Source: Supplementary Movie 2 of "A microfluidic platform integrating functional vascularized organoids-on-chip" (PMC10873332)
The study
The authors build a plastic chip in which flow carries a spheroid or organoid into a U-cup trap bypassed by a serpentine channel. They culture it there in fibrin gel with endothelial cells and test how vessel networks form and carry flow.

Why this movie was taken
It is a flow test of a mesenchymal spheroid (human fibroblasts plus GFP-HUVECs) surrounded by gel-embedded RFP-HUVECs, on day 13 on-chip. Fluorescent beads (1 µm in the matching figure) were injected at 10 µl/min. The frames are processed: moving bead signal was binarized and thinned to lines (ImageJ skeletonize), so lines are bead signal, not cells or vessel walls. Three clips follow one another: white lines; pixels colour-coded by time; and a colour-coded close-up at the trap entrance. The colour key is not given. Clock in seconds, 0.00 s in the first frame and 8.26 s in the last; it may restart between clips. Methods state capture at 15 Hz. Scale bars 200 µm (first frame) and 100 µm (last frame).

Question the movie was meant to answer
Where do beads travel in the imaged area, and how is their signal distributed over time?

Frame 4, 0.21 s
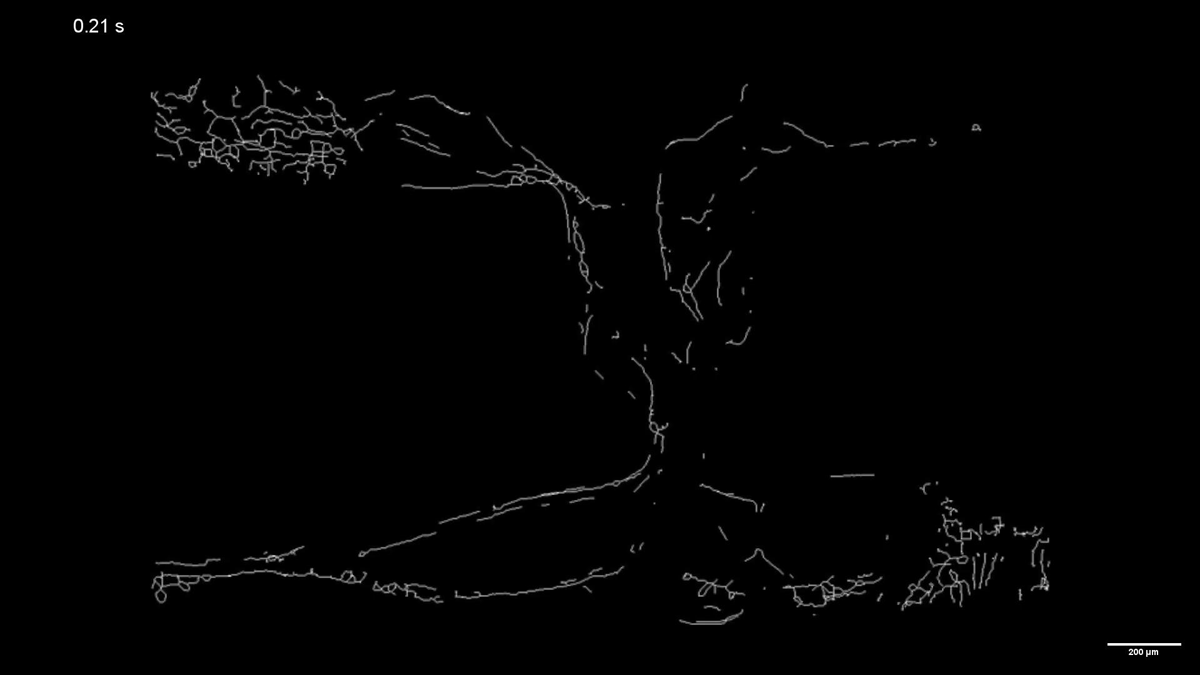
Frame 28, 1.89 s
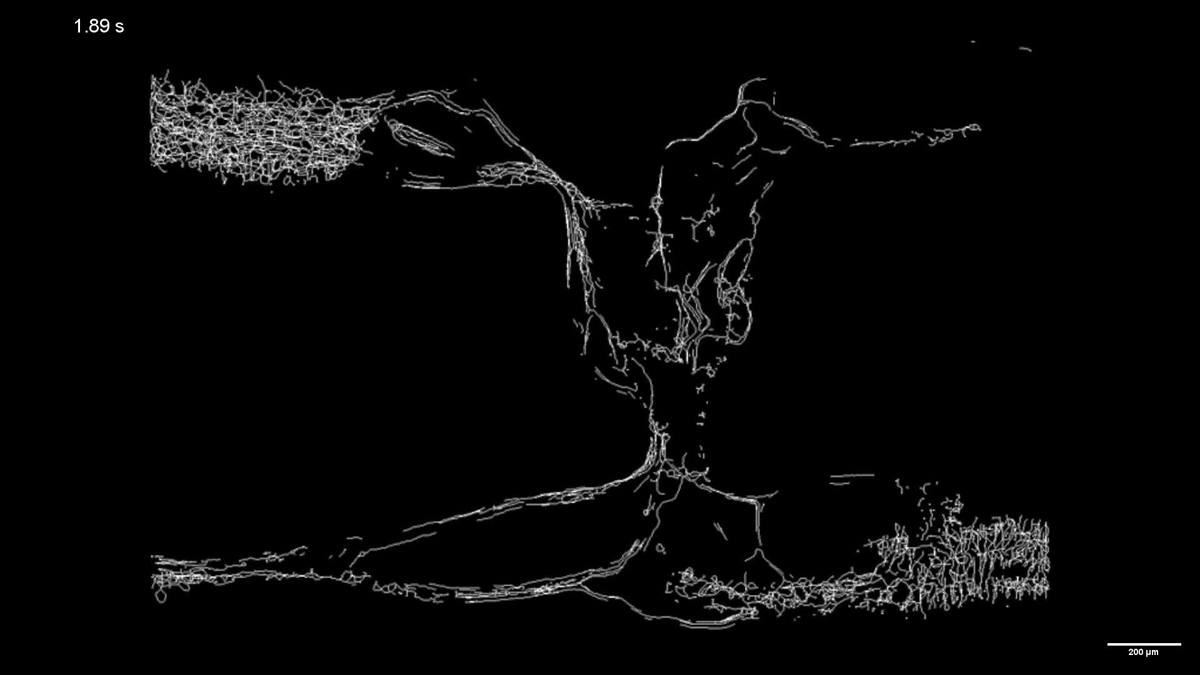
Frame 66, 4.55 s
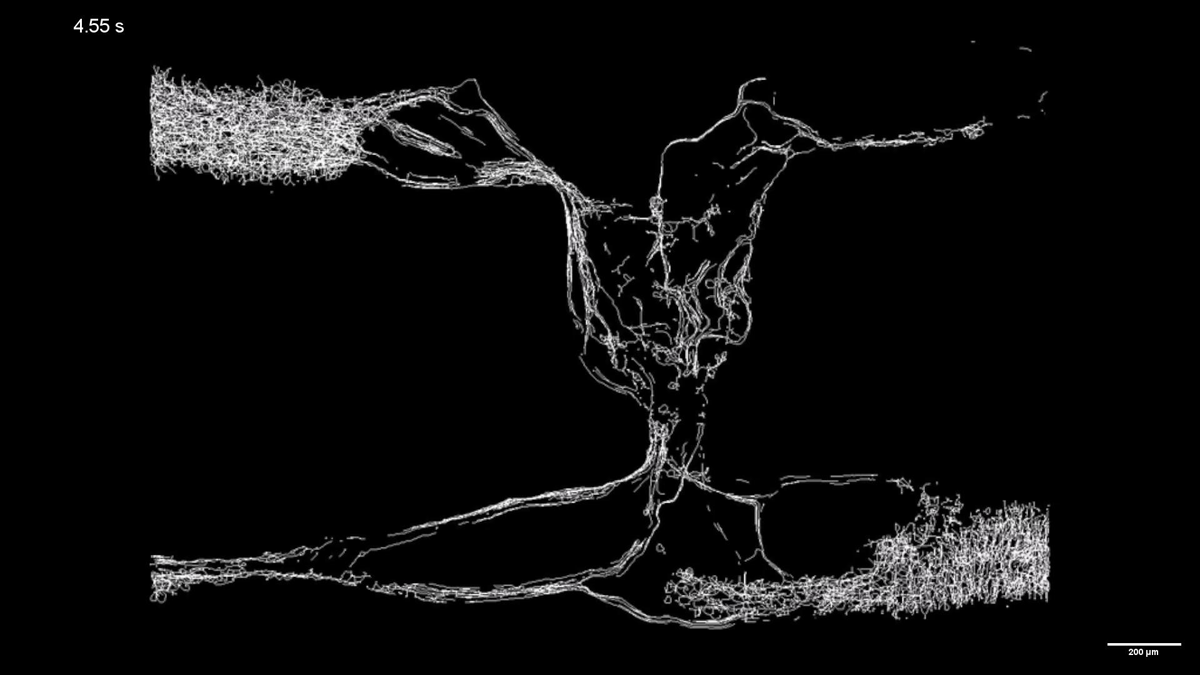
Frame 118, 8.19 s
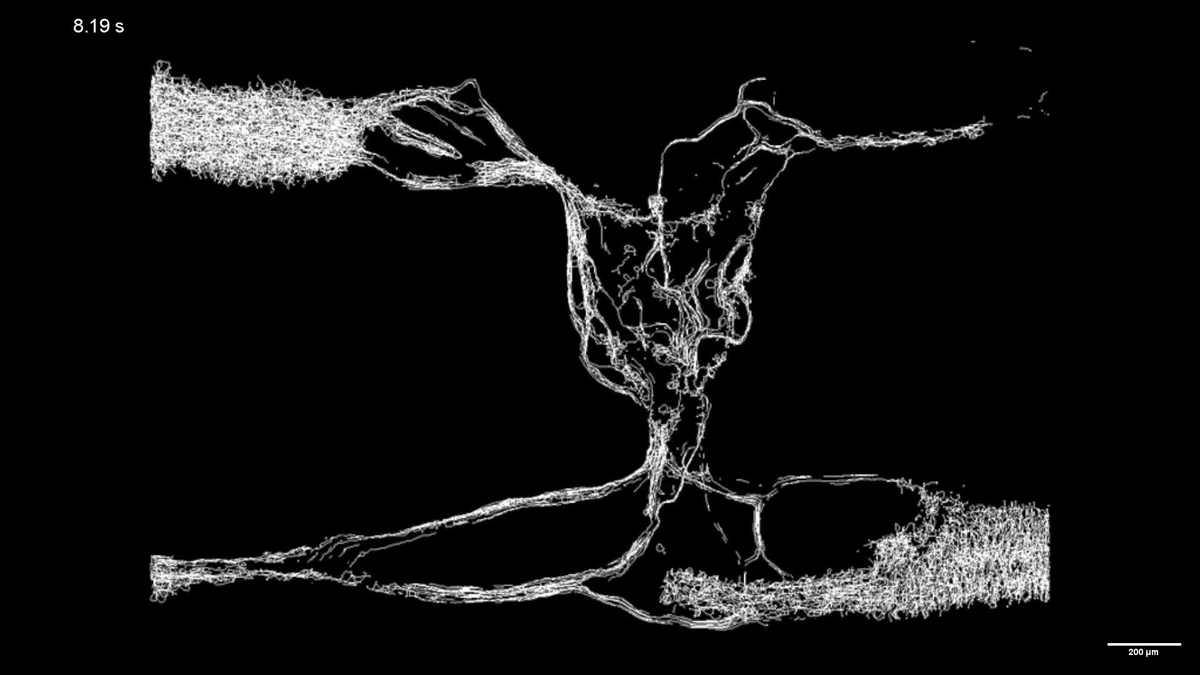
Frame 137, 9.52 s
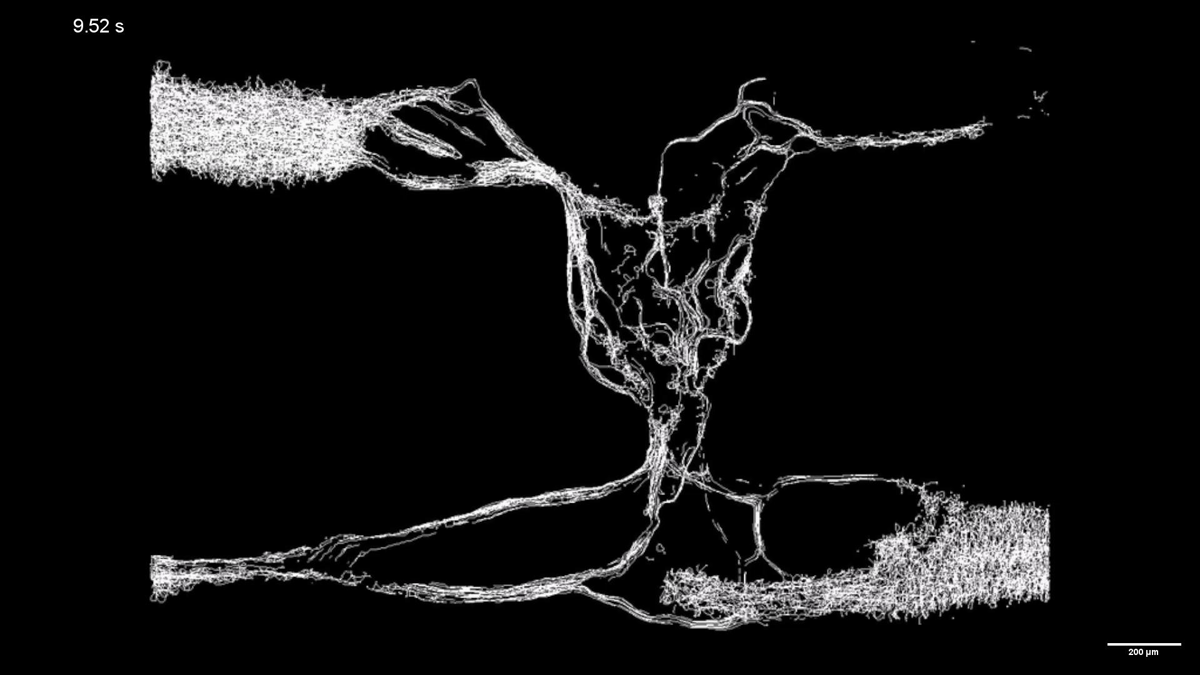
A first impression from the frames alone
A loop vessel used repeatedly in the wide view carries almost no beads in the close-up. Frames: in the wide clip the loop's near side is marked within the first second and thickens for several seconds. In the close-up, the smooth isolated track that appears after about 3.6 s matches this side by its position relative to the sharp bend and trunk, yet it is essentially the only mark there until 8.26 s. Inference: flow through the loop may have fallen between two separate recordings, from a plug, a changed pressure balance or intermittent perfusion. In looped networks the connecting limbs are the most sensitive to small pressure changes. A shallower focal depth at higher magnification could instead hide most beads.

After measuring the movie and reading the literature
Loop vessel looks emptier in close-up view
A small side vessel gained bead tracks in 8 of 64 steps of a wide recording but 1 of 54 in an apparently separate close-up, and the vessel below it in 22 of 64 against none of 54; without raw close-up frames, a local focus or processing difference cannot be told from a real fall in flow.

What cannot be tested comes first: no raw close-up frames, focal position or recording order are available, so a change in flow cannot be separated from a change in what the microscope or the processing kept.

The trapped spheroid is fed mainly from the left inlet; a smaller loop rises above the trap mouth. The first reader saw its near limb fill repeatedly in the wide view and carry one track in the close-up. Registration puts that track on the near limb, so the same vessel is compared. It is written once, at frame 339. New signal appears there in 8 of 64 wide steps and 1 of 54 close-up steps (p = 0.04). Beads come in bursts, and counting bursts gives 5 against 1, which is not significant (p = 0.22). The inlet limb is busy in both clips (28 of 64, 36 of 54), so beads were not lacking.

The stronger deficit is just below, in a vessel inside the spheroid: 22 of 64 steps against 0 of 54, or 11 bursts against 0 (p = 0.0009). I picked that region after seeing the overlay, so this is exploratory.

The clips appear to be separate recordings. The two wide clips match frame by frame and neither matches the close-up at any lag, though Figure 2g draws the close-up as a box of the same stack. The clock also seems to run about twice too fast (inferred), and the scale bars disagree with the registered magnification.

My first explanation was that the close-up missed dim beads. Near-limb beads are indeed faint in raw Movie 1. But across 59 tiles, places dim in Movie 1 gained events in the close-up (Spearman -0.58). General loss of sensitivity is therefore not supported. A shifted focal plane could still dim what was sharp and sharpen what was dim, and would fit the bright vessel below. It fits the near limb less well, since that was dim and did not gain. Tiles to the left gained too, so the loss is local.

A real fall in flow along this secondary path therefore remains a serious rival, at about 30%. It rests on one chip and one close-up, and that the two segments share one path is inferred. No plug was seen. The paper reports the secondary path and network-wide perfusion but compares no vessel between clips. The nearest theory, instability in redundant vessels, needs red cells. I still favour local focus, processing and sampling together, at about 65%, but this is a judgement, not a demonstration.

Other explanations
1. Real fall in flow along the near side and the vessel below (plug, pressure balance, intermittent perfusion), about 30%. For: both fall (8 of 64 to 1 of 54; 22 of 64 to 0 of 54) while the inlet limb does not, and dim tiles elsewhere gained, so beads there should have been detectable. Against: near-side bursts not significant (p = 0.22); that the two segments form one flow path is inferred; one chip, one close-up, order and interval unknown; a plug was not seen.
2. General loss of dim beads in the close-up: tested and not supported.
3. Chance for both segments, under 5%: 11 bursts against 0 in the vessel below.
4. Manual clearing or masking, about 5%: blocks with no lit pixels, no direct evidence.
5. Same recording, cropped: very unlikely (no matching lag), although Fig. 2g draws it as a box of the same stack.
6. Wrong vessel: rejected by registration.

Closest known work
PMC10873332 (source, opened): same vessels and beads; reports network-wide perfusion and path B, no difference between recordings.
PMC9270315 (opened, passages): nearest for the flow reading; models a redundant vessel joining two branches that can carry no flow or oscillate. Differs: needs red-cell haematocrit effects, absent with beads. What would be left as new is only an example in a self-assembled organoid network, if real.
PMC9099138 (opened, passages): review; out-of-focus tracers affect automatic processing. Same concern, no loop or organoid case.
PMC5747476 (search result only): red cells transiently block zebrafish vessels; differs in cells versus 1 µm beads.
PMC9780384 (search result only): ex vivo mouse intestine, access to flow after loss of flow; differs in tissue and time scale.

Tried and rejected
My first explanation, that the close-up missed dim beads in general, was tested over 59 tiles and came out against; I withdraw it and the claim that the whole lower-right corner loses tracks. First registration run returned nothing and was redone. First frame matching counted compression noise as steps and was repeated with a positive control and a misalignment control. Movie 1 matched clip 1 at no lag (best 0.03), so it serves only as another raw sample. The length of the single track was dropped as unreliable.

